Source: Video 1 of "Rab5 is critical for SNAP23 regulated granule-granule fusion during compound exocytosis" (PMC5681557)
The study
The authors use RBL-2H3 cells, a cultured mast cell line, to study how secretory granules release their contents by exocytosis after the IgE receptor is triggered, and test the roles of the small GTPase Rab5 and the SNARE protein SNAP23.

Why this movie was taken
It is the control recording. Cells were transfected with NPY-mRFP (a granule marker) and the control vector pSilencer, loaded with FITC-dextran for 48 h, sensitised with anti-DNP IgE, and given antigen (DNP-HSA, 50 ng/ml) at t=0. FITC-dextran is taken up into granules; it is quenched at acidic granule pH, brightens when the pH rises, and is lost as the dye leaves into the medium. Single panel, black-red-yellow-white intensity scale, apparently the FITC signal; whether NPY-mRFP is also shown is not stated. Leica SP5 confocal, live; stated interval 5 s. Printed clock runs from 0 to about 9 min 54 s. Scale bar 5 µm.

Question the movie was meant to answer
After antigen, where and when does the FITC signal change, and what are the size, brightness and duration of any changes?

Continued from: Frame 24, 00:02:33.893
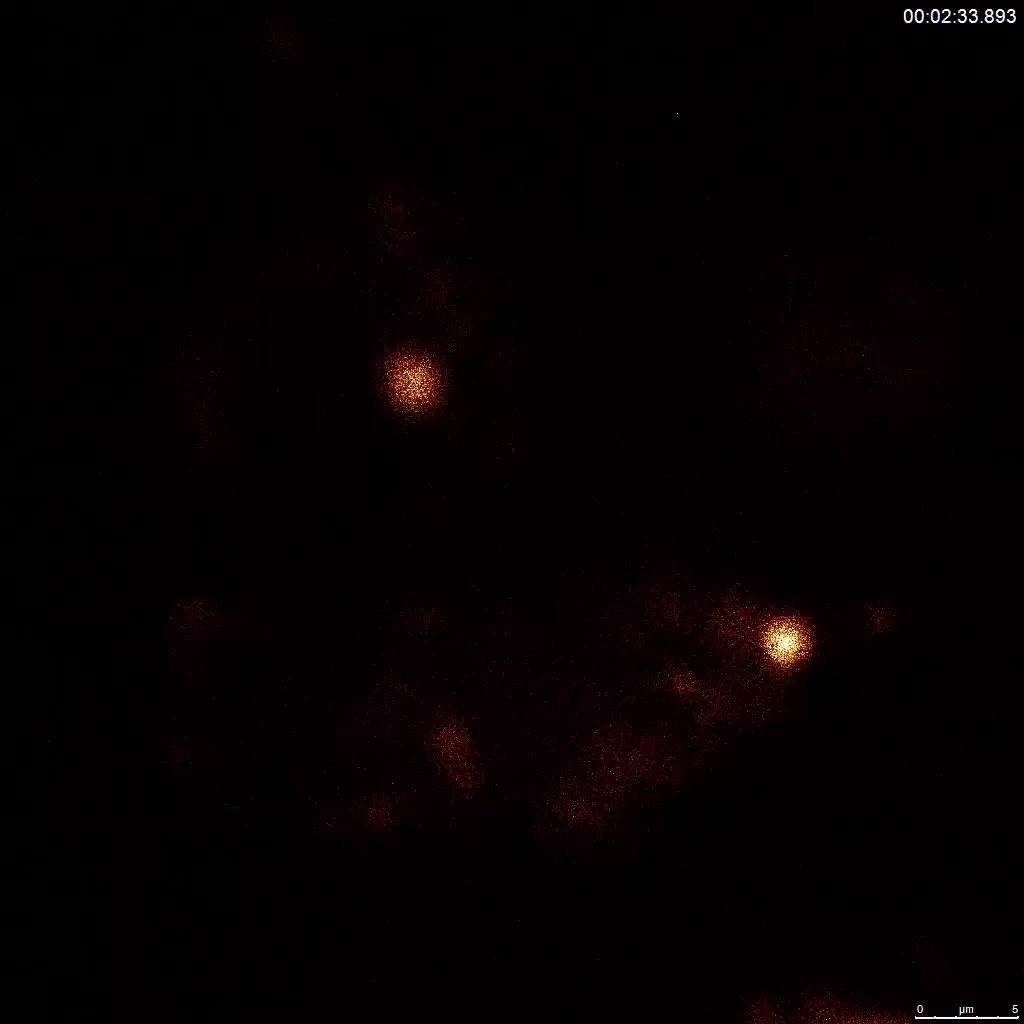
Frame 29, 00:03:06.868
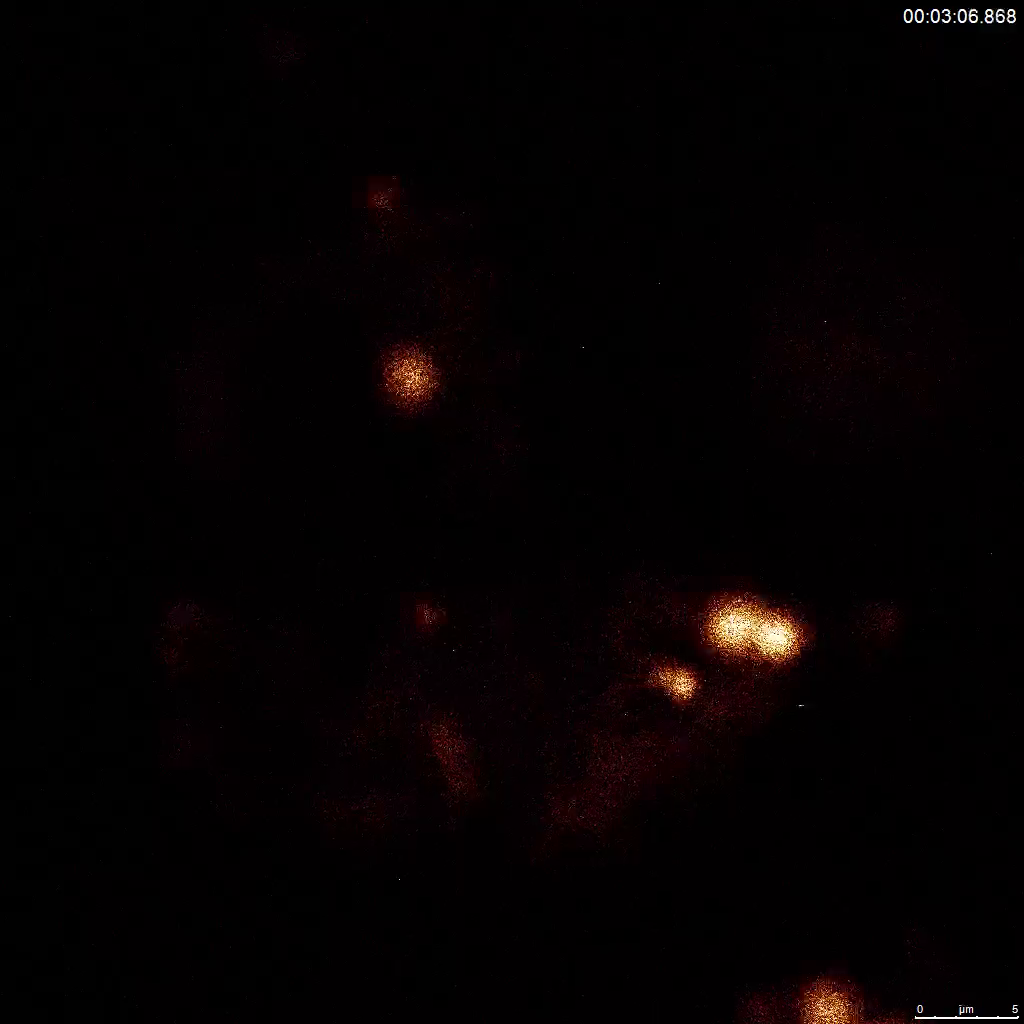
The cells now show more frequent local brightening, most of it probably from pH rises in individual granules. First, between 154 and 165 s, a faint granule near the tapered end lights up to about 1.4 µm with a dimmer tail. It stays bright through 187 s, unlike the earlier rapid flash, so its pore is probably narrow or has resealed, letting protons out while retaining dextran.

Between 176 and 187 s, a faint granule touching the large compartment becomes a nearly saturated body about 3 µm wide, and a compartment in a third cell, cut off by the field edge, also brightens. In the same step, single 1 µm granules become clear in the rounder neighbour and at the edge of the elongated cell's broad part, and the neighbour's large compartment gains about a fifth in peak brightness. A slight refocus may therefore contribute, but it cannot explain a more than twofold gain at the tapered end. The touching pair remains two-lobed, with the older compartment about 0.5 µm closer. They may be fusing, which could itself raise the granule's pH without opening it to the medium; simple overlap is also possible. Subsequent loss of dextran would show release.

The elongated body in the broad part dims slightly, weakening my early-pH-rise suggestion.

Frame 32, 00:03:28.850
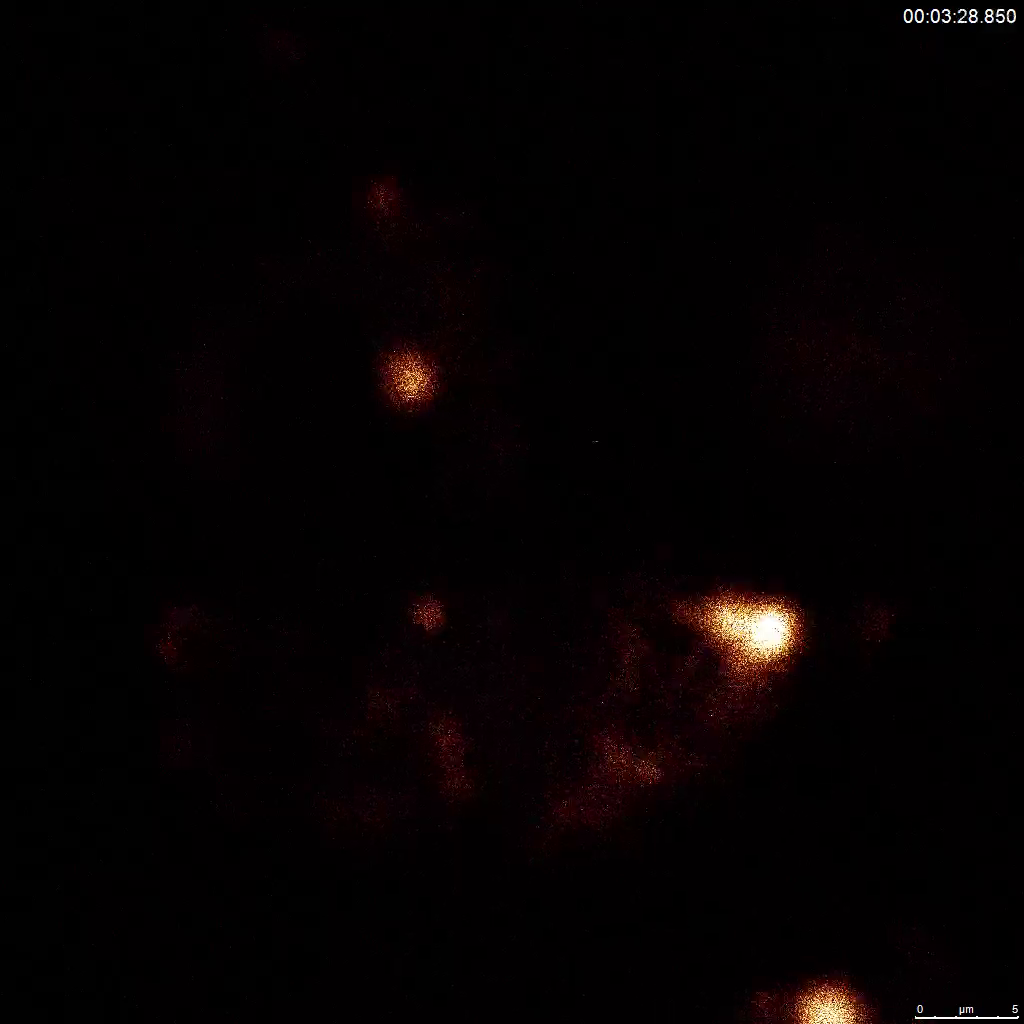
The tapered end of the elongated cell is now secreting most actively, and its granules behave differently from one another. The small granule that lit up by 165 s stays bright until 198 s, losing only its faint tail, then vanishes by 209 s. A narrow pore probably neutralised it for over 30 s before widening and letting the dextran out. It could instead have moved about 5 µm and joined the large compartment, but no intermediate position is seen.

The companion touching the large compartment dims by 198 s, so it may have lost some dextran. By 209 s it is bright again and drawn into a tail, while the large compartment's core saturates and a diffuse skirt spreads toward the cell body. The rounder neighbour's compartment is unchanged, so focus is an unlikely cause. Probably the large compartment has lost acidity, gained dextran by fusing with its companion, or both. The skirt could be escaping dextran or newly lit granules. A shared lumen is plausible but unproven; joint emptying would support compound exocytosis.

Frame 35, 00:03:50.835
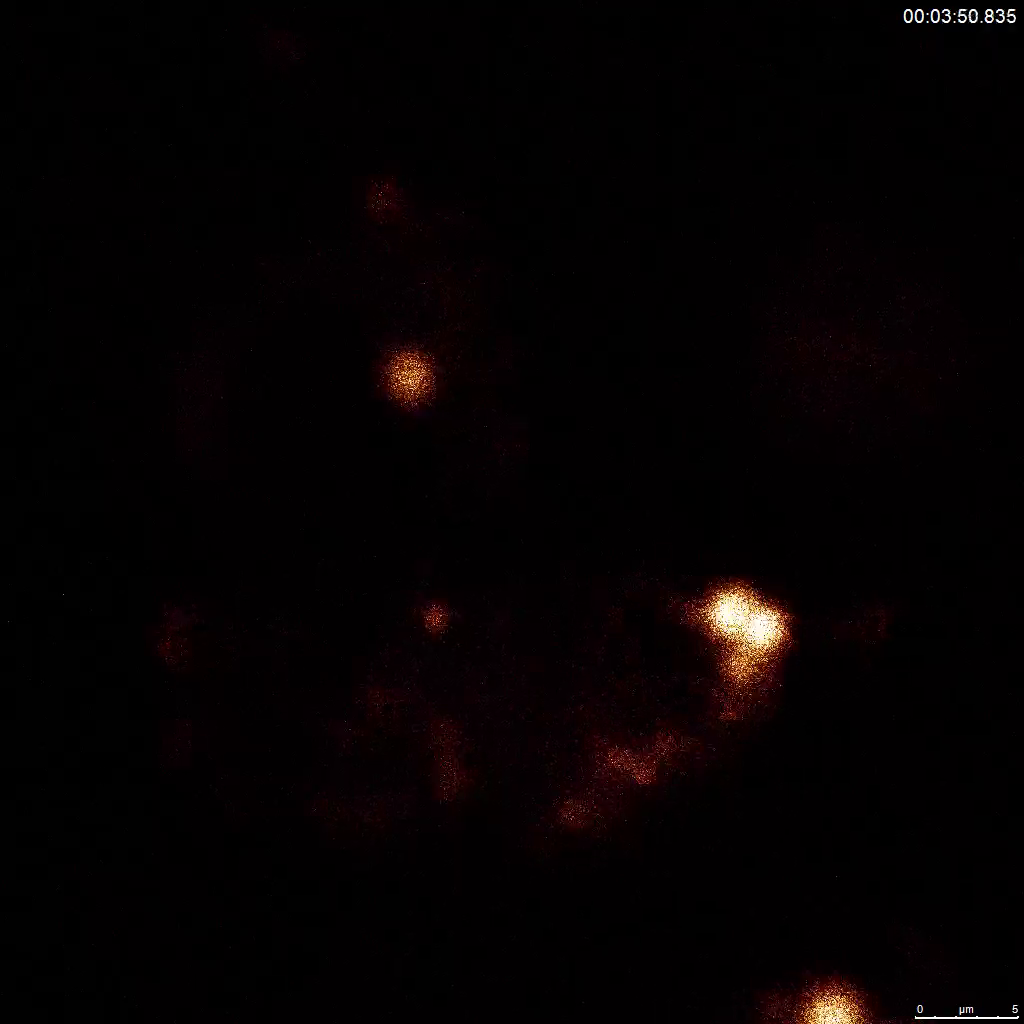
The two compartments at the tapered end of the elongated cell still hold abundant dextran and have not emptied together. The companion is weaker at 220 s, then by 231 s becomes a round, nearly saturated body about 2 µm wide, while the older compartment's saturated core shrinks. The rounder neighbour and the third cell's compartment stay nearly steady, so a focus shift is unlikely. One explanation is a narrow fusion pore between the pair, passing dextran into the companion and evening out their pH; separate pH changes, or movement of the companion in depth, could look the same. They remain two-lobed, so full merging is not shown. The companion's earlier dimming now looks less like dextran loss, since its brightness keeps returning.

The skirt condenses into a defined tail about 3–4 µm long, reaching toward the cell body. Free dextran in the medium should disperse within seconds, so I now favour membrane-bound dye: probably deacidified granules lined up beside the pair, perhaps joining them one after another.

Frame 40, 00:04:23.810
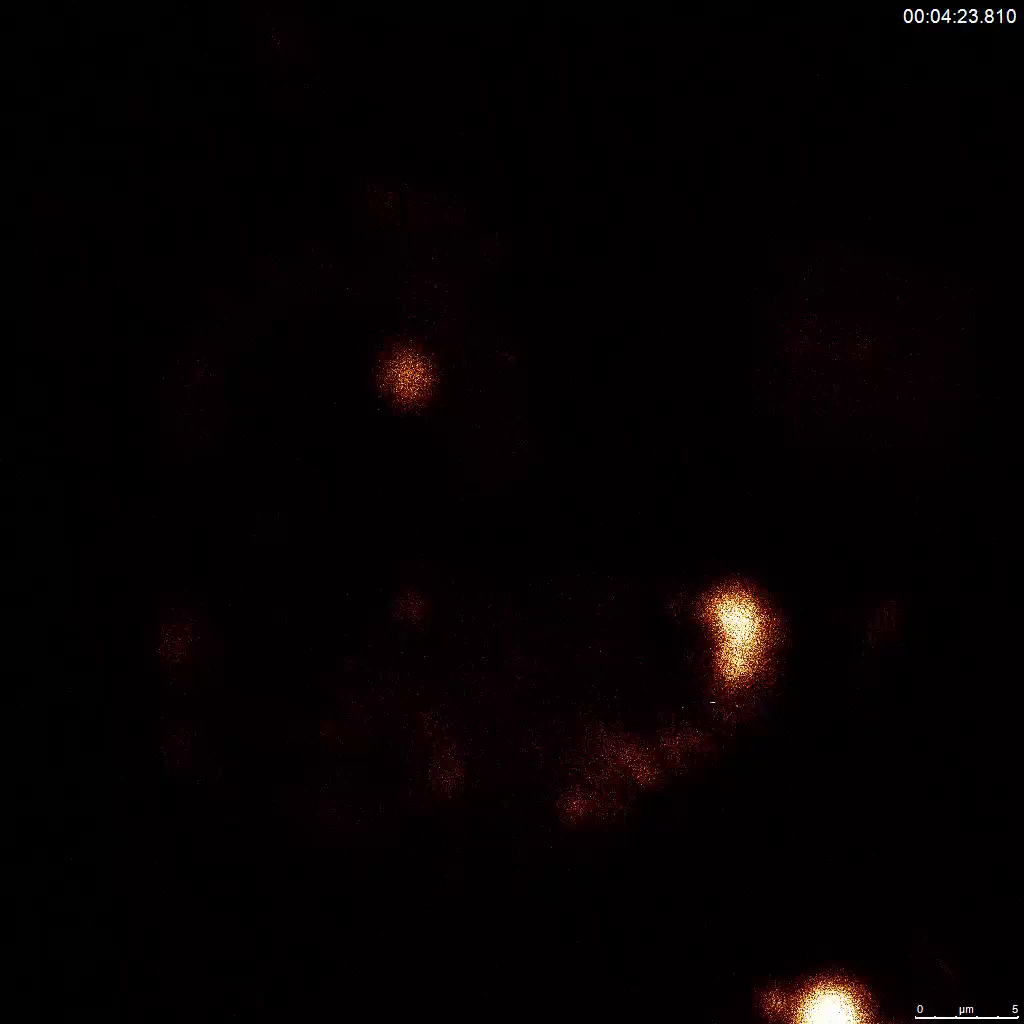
The granules at the elongated cell's tapered end are reorganising into one continuous-looking compartment, probably by fusing, but they have not emptied. At 242 s the tail beside the pair has become a bright third lobe while both older lobes lose their saturated cores. By 253 s the original compartment at the cell's tip is only a shoulder, and the companion is now the brightest lobe; by 264 s a single slightly waisted body about 5 µm long remains. The original compartment, sealed-looking for the first three minutes, has thus stopped being a separate structure. Dextran passing through pores between granules would explain why lobes dim as another brightens, supporting the granule-by-granule joining I suggested earlier. The original compartment could instead have released some dextran outside or slipped under its companion in depth, and touching granules could still have separate lumens. The cluster's total signal falls by about a quarter, so a modest loss is possible.

The third cell's compartment brightens to saturation mainly between 253 and 264 s, and a small granule beside it also becomes clearer. The rounder neighbour's compartment dims slightly over the same interval, so a uniform focus shift is unlikely. The third cell's granule lumen is probably losing acidity, through a narrow pore or by fusing with a neighbour; no dextran loss is visible yet.

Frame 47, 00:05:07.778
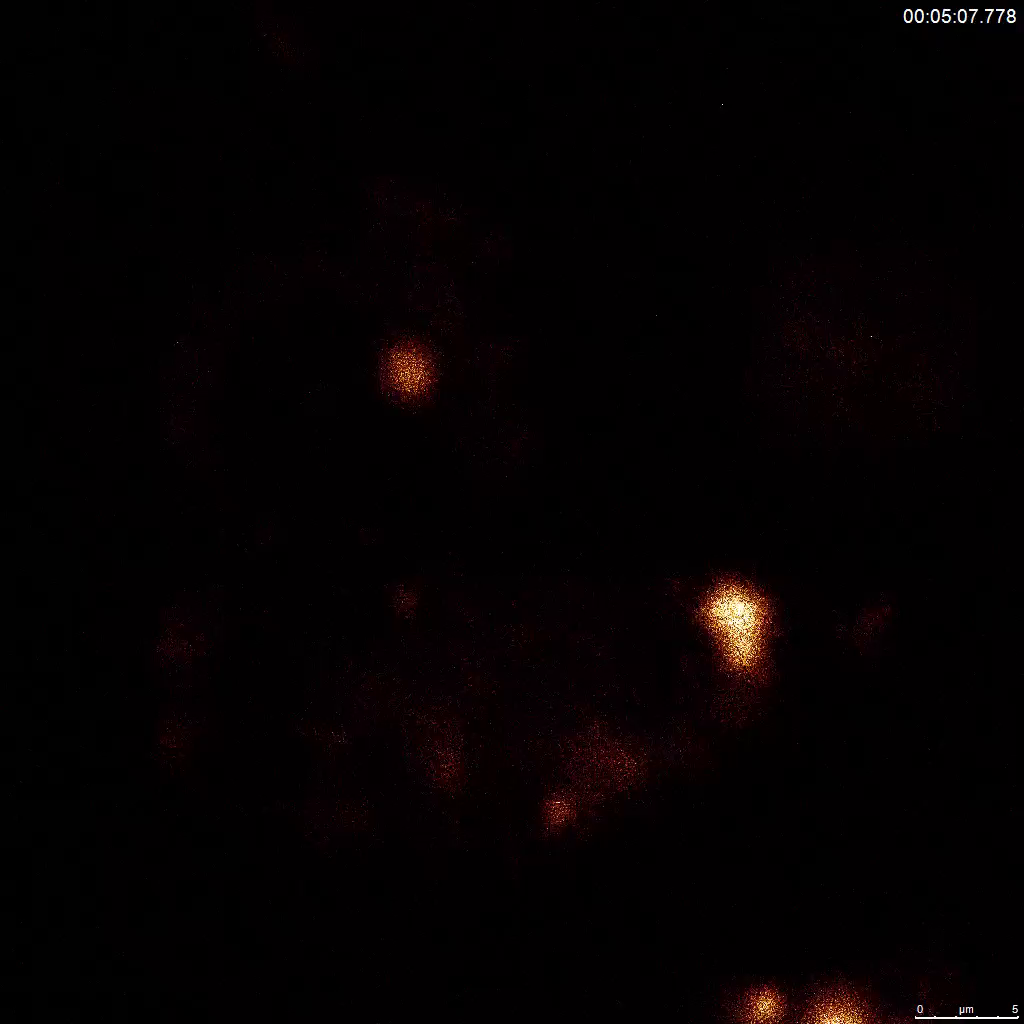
The third cell's large compartment is now probably losing the dextran it lit up with by 264 s. Its saturated area shrinks by 275 s and has largely gone by 297 s, and it is dimmer still at 308 s, while the rounder neighbour's compartment stays steady. This rise and fall fits a lumen that first lost acidity, then slowly released dye through a restricted pore, unlike the flash-and-empty event near 99 s. Reacidification, or movement partly beyond the field edge, could also cause the fall. The small granule beside it becomes a distinct bright body about 2 µm wide, so some dextran may have passed into it, or its own pH may have risen.

The elongated cell's fused-looking compartment remains bright and only shortens slightly into a wedge, so it has not emptied; membrane relaxation after fusion could explain the rounding. A granule at the edge of this cell's broad part sharpens by 308 s while the granules between it and the tapered end fade, possibly an early pH rise, though movement or a small depth change could do the same.

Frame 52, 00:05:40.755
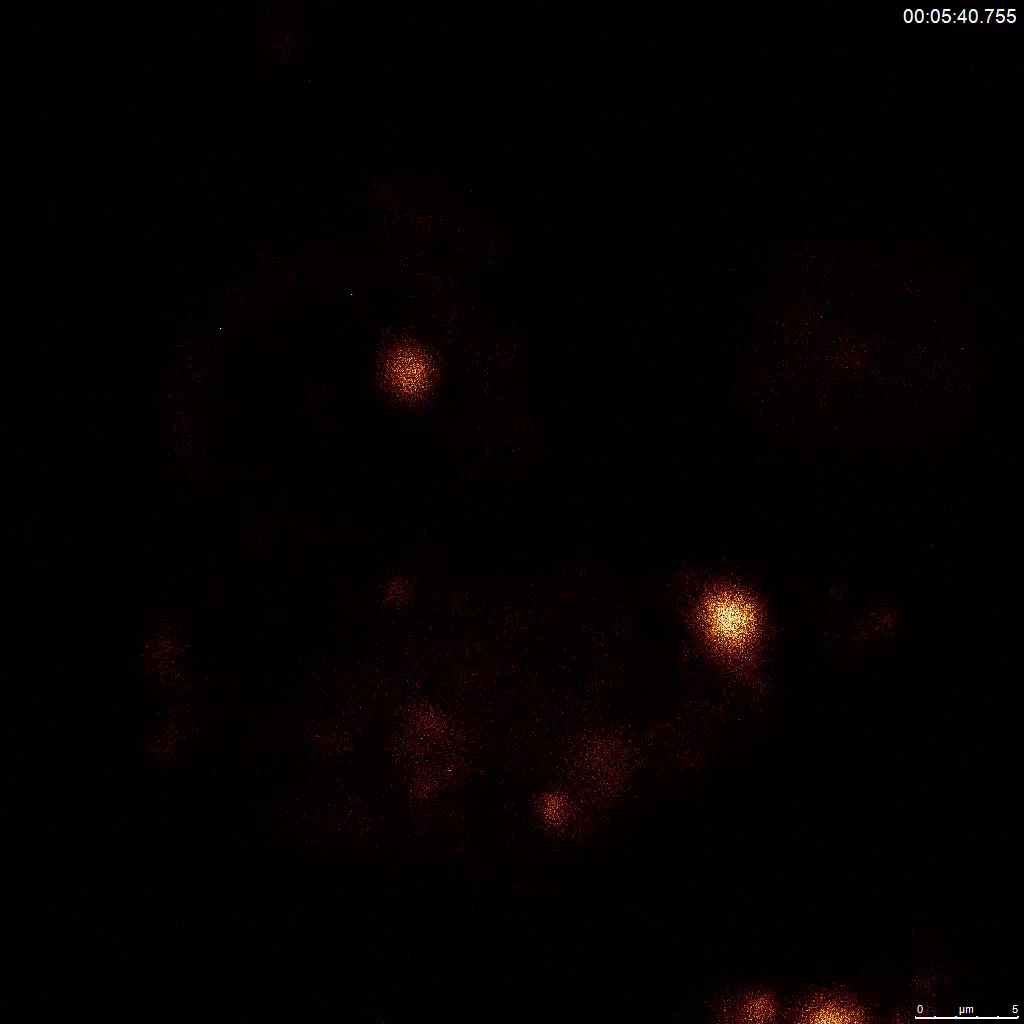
The compound-looking compartment at the elongated cell's tapered end probably finishes merging, then begins to lose dextran. Its remaining lobe is drawn in by 319 s, leaving one oval body with a larger saturated core. By 341 s the body is round, about 3–4 µm across, and its total signal has fallen by more than half in 22 s. Rounding fits membrane relaxing after the joining granules share one lumen; the brief rise and fall fits a pore that first neutralises the lumen, then lets dye leak out. The rounder neighbour's compartment stays steady, arguing against focus or bleaching. Still, one lobe sliding over the other could give the same sequence, and reacidification could dim it. Much dye remains, so any pore is restricted.

In the third cell, the small granule fades mainly after 319 s, consistent with dextran loss following its earlier brightening, although slight movement beyond the field edge may contribute.

The sharpened granule at the broad part's edge brightens by about another third to 319 s, then loses roughly that gain by 341 s. This supports an early pH rise through a narrow pore, although a small depth change could do the same.

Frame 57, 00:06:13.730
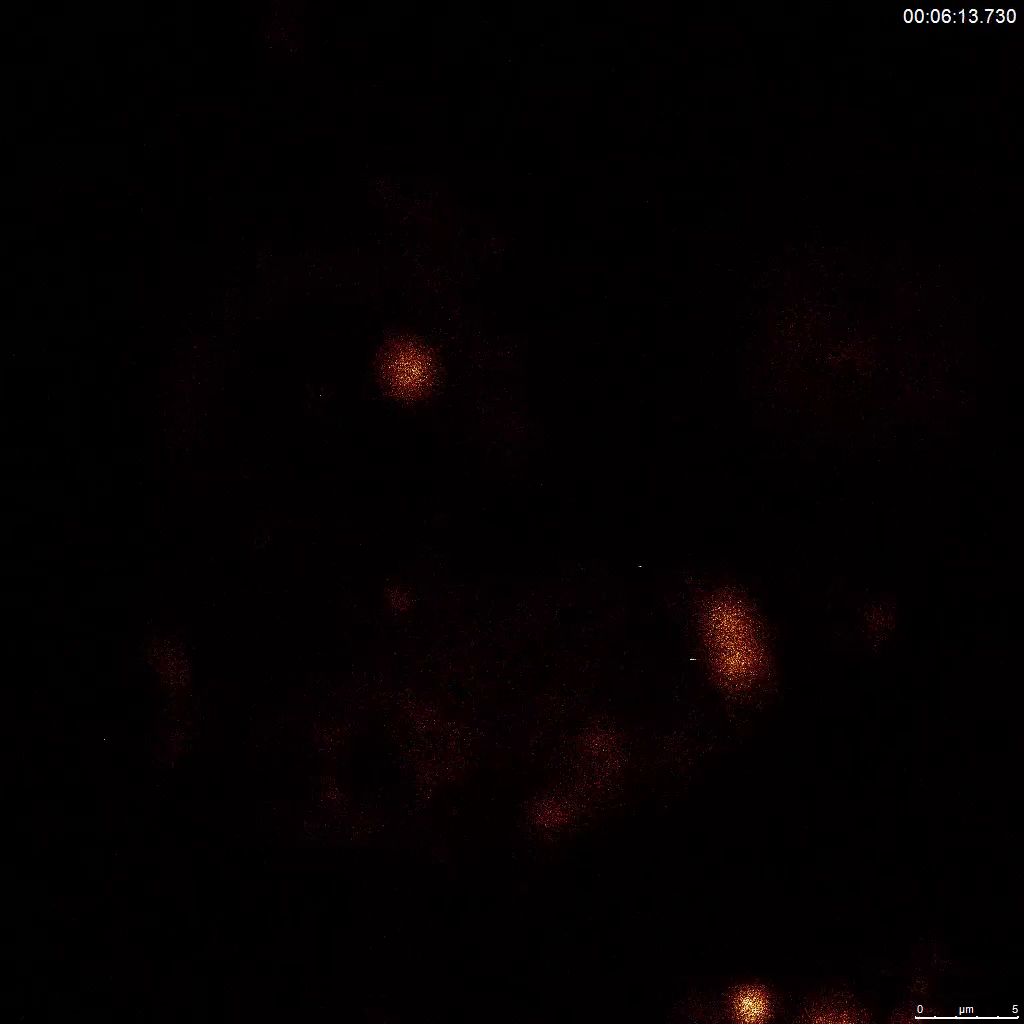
The compartment at the elongated cell's tapered end keeps losing signal, probably as dextran leaks out of a connected or tightly packed granule cluster. It stays bright at 352 s, with a short extension toward the cell body, then stretches by 363 s. By 374 s it is about 4.5 by 3 µm, evenly dim, with two weak centres, and its total signal is about a fifth of that at 319 s. The rounder neighbour's compartment remains steady, so focus or bleaching alone is unlikely. Granules in the third cell also dim in the last step, however, so a small depth change may add to it, and reacidification could also dim the cluster. The re-elongation weakens my claim that merging had finished: two lobes may simply have overlapped in depth, or a new granule may have joined.

In the third cell, the small granule flares to near saturation by 352 s and stays bright, while its larger companion fades by 374 s. My reading of its earlier fading as dextran loss therefore looks wrong or incomplete. Renewed pH rise or dextran transfer from the companion could explain the flare, though slight movement inward from the field edge may contribute.

The granule at the broad part's edge stays bright until 363 s, then loses more than half its brightness by 374 s. After its slow earlier rise, this could be dextran released through a widening pore, with the same depth caveat.

